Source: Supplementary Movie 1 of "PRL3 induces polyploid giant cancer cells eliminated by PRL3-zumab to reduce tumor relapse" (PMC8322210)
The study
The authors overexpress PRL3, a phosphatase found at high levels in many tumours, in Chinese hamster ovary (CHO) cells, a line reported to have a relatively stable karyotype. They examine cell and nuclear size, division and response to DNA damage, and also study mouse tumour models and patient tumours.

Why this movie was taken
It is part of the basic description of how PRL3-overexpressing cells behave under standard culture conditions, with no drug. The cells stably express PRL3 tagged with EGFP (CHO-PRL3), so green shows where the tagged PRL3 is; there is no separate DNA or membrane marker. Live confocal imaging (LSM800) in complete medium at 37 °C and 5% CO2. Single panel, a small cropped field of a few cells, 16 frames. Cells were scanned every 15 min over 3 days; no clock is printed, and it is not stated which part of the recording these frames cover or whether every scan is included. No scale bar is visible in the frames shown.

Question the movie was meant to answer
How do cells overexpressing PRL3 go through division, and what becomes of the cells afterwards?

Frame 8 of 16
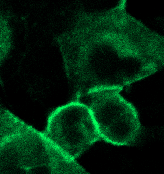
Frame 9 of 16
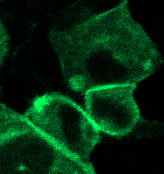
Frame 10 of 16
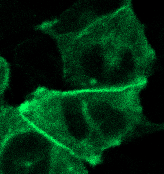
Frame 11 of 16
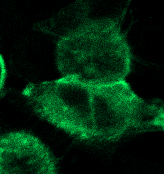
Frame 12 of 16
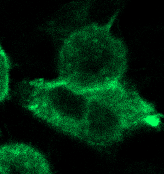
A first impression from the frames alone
A late loss of the partition: two respreading bodies apparently become one binucleate cell. Seen: a furrow (frame 7), two bodies with a strong PRL3 boundary (frame 8), respreading and peeling apart from one side (frame 9). At frame 10 the edge-to-edge boundary is gone while the contacts with the upper cell and the bright neighbour stay sharp and bright. Two PRL3-poor areas then share one outline to the end. Known: daughters stay joined by an intercellular bridge until abscission, and a bridge that is not cut can widen and regress, leaving a binucleate cell. Inference: furrow assembly works and the failure comes at bridge stability or abscission, as the daughters regain traction. Fusion of fully separated sisters would look the same. This is a direct route to doubled DNA content, but a causal role for PRL3 is not shown.

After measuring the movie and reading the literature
Boundary between daughter cells fades, but not completely
In the one cell division followed in this movie, the bright line between the two daughters fades sharply, yet a fainter line stays between their nuclei, so the movie does not settle whether they became one cell with two nuclei or are still two cells pressed together.

This is one division in one movie (1 of 1), without DNA or membrane marker, z-stack or control. The tests that would decide, a membrane dye and bleaching of one half, cannot be run on it.

A PRL3-overexpressing CHO cell rounds up, furrows into two bodies, and its daughters flatten again. The first reader saw the wall between them disappear at frame 10 and inferred a binucleate cell made by late failure of cytokinesis.

The fading is real. The boundary, mostly above 200 grey levels in frames 8-9, falls to about 85-107 in the upper part in frame 10, while both other contacts measured stay near 190. Frame brightness and sharpness barely change. In the lower part no ridge is found.

But the boundary is not wholly gone. In frame 10 a line still runs between the two dark areas. It peaks at 118, against 72-103 for modelled strips of plain cytoplasm. A line beats at least 96% of random paths in all seven frames 10-16, though I chose its end points by eye.

Neither fact settles the matter. The contact with the separate upper cell weakens in frames 13-14 and returns in frame 15, so a weak ridge in one plane need not mean missing membrane. Against a partition, the undivided mother has a strand between two dark lobes that scores as high as the line in frames 12-16, the line is not clearly brighter than cytoplasm from frame 11, and a brightness difference between the two nuclear areas does not last. PRL3 may also be an imperfect membrane marker: its relative PRL-1 exchanges at the membrane within seconds. The movie ends about 135 min after the furrow if frames are 15 min apart, perhaps too early for normal sisters to part (inference). I give a persisting partition and late regression equal odds; fusion of separated sisters is unlikely but not excluded.

The interpretation is the paper's own. Text, movie title and Fig. 2a present this very division as incomplete cytokinesis. Fig. 2a stops at the panel matching frame 10, where the remnant line is visible. In review, 'fusion' was removed. Late regression after full furrowing is known in human hepatocytes 0.5-2.5 h after the furrow and in chrysotile-treated cells. PRL-3 is reported to speed cytokinesis in MDCK cysts, which would not simply predict failure.

So the event is already published. What remains is a caution: this single example does not by itself prove that a binucleate cell formed, and says nothing about whether PRL3 caused it.

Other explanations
1. Fusion of fully separated sisters, about 5%. For: two apparently separate bodies in frames 8-9. Against: nothing shows abscission happened; a reviewer objected to 'fusion' and the authors removed it. Pixels cannot exclude it. 
2. Reporter redistribution without membrane loss (a route to A). For: the relative GFP-PRL-1 exchanges at the plasma membrane with half-time about 2 s in Jurkat cells, so PRL3 brightness need not report membrane presence; that PRL3 behaves alike is inference. Against: 2 of 2 other contacts keep their brightness in frame 10. 
3. The residual line is a cytoplasmic strip or internal fold in one cell (supports B). For: mother strand mean 1.58, top bin 2.37; line not above cytoplasm from frame 11. Against: frame 10 upper line exceeds the strip model and averages 2.29. 
4. Detection artefact (bleaching, saturation, whole-frame defocus), about 5% at frame 10: other contacts and frame statistics unchanged. More plausible in frames 13-14, where the known contact blurs too.

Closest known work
Nearest: PMC8322210 (source, opened in passages): same event and same claim. Left as new: only the caution that a partial line persists and that the single-plane movie does not prove a binucleate outcome. 
PMC11090133 (opened in passages): human hepatocyte organoids furrow fully, form a midbody, then regress 0.5-2.5 h later to binucleate cells. Same sequence proposed here and compatible timing; differs in membrane and tubulin markers, 5-min imaging, n = 11-18 events and mechanism. 
PMC4891019 (opened in passages): chrysotile-treated cells re-join after a bridge stage, one after 7 h. Similar outcome, different cause. 
PMC5117205 (opened in passages): PRL-3 in MDCK cysts accelerates cytokinesis and mispositions the midbody; passages read report faster cytokinesis, not failure. 
PMC10511051 (opened in passages): PRL causes spindle misorientation and aneuploidy; no cytokinesis failure in passages found. 
PMC4910772 (opened in passages): nanotubes block cytokinesis, giving binucleate cells. 
PMC7793866 (opened in passages): fast GFP-PRL-1 exchange at the membrane.

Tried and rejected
Bleaching, saturation and global defocus as cause of the frame 10 drop: rejected. My first cytoplasm-strip model (dark on both sides, 95 levels, 'twice as bright'): replaced by a stricter one with measured sides and no peak alignment, which reduces the excess. Cytoplasmic step under the nuclei as proof of a partition: not used, right-hand samples overlap the dark nuclear area. Nuclear-area brightness as proof of two cells: not used, the difference vanishes or reverses in frames 15-16. Automatic trace of the strip between the upper cell's dark lobes, and the frame 5 nuclear-rim trace: slid off target, discarded.

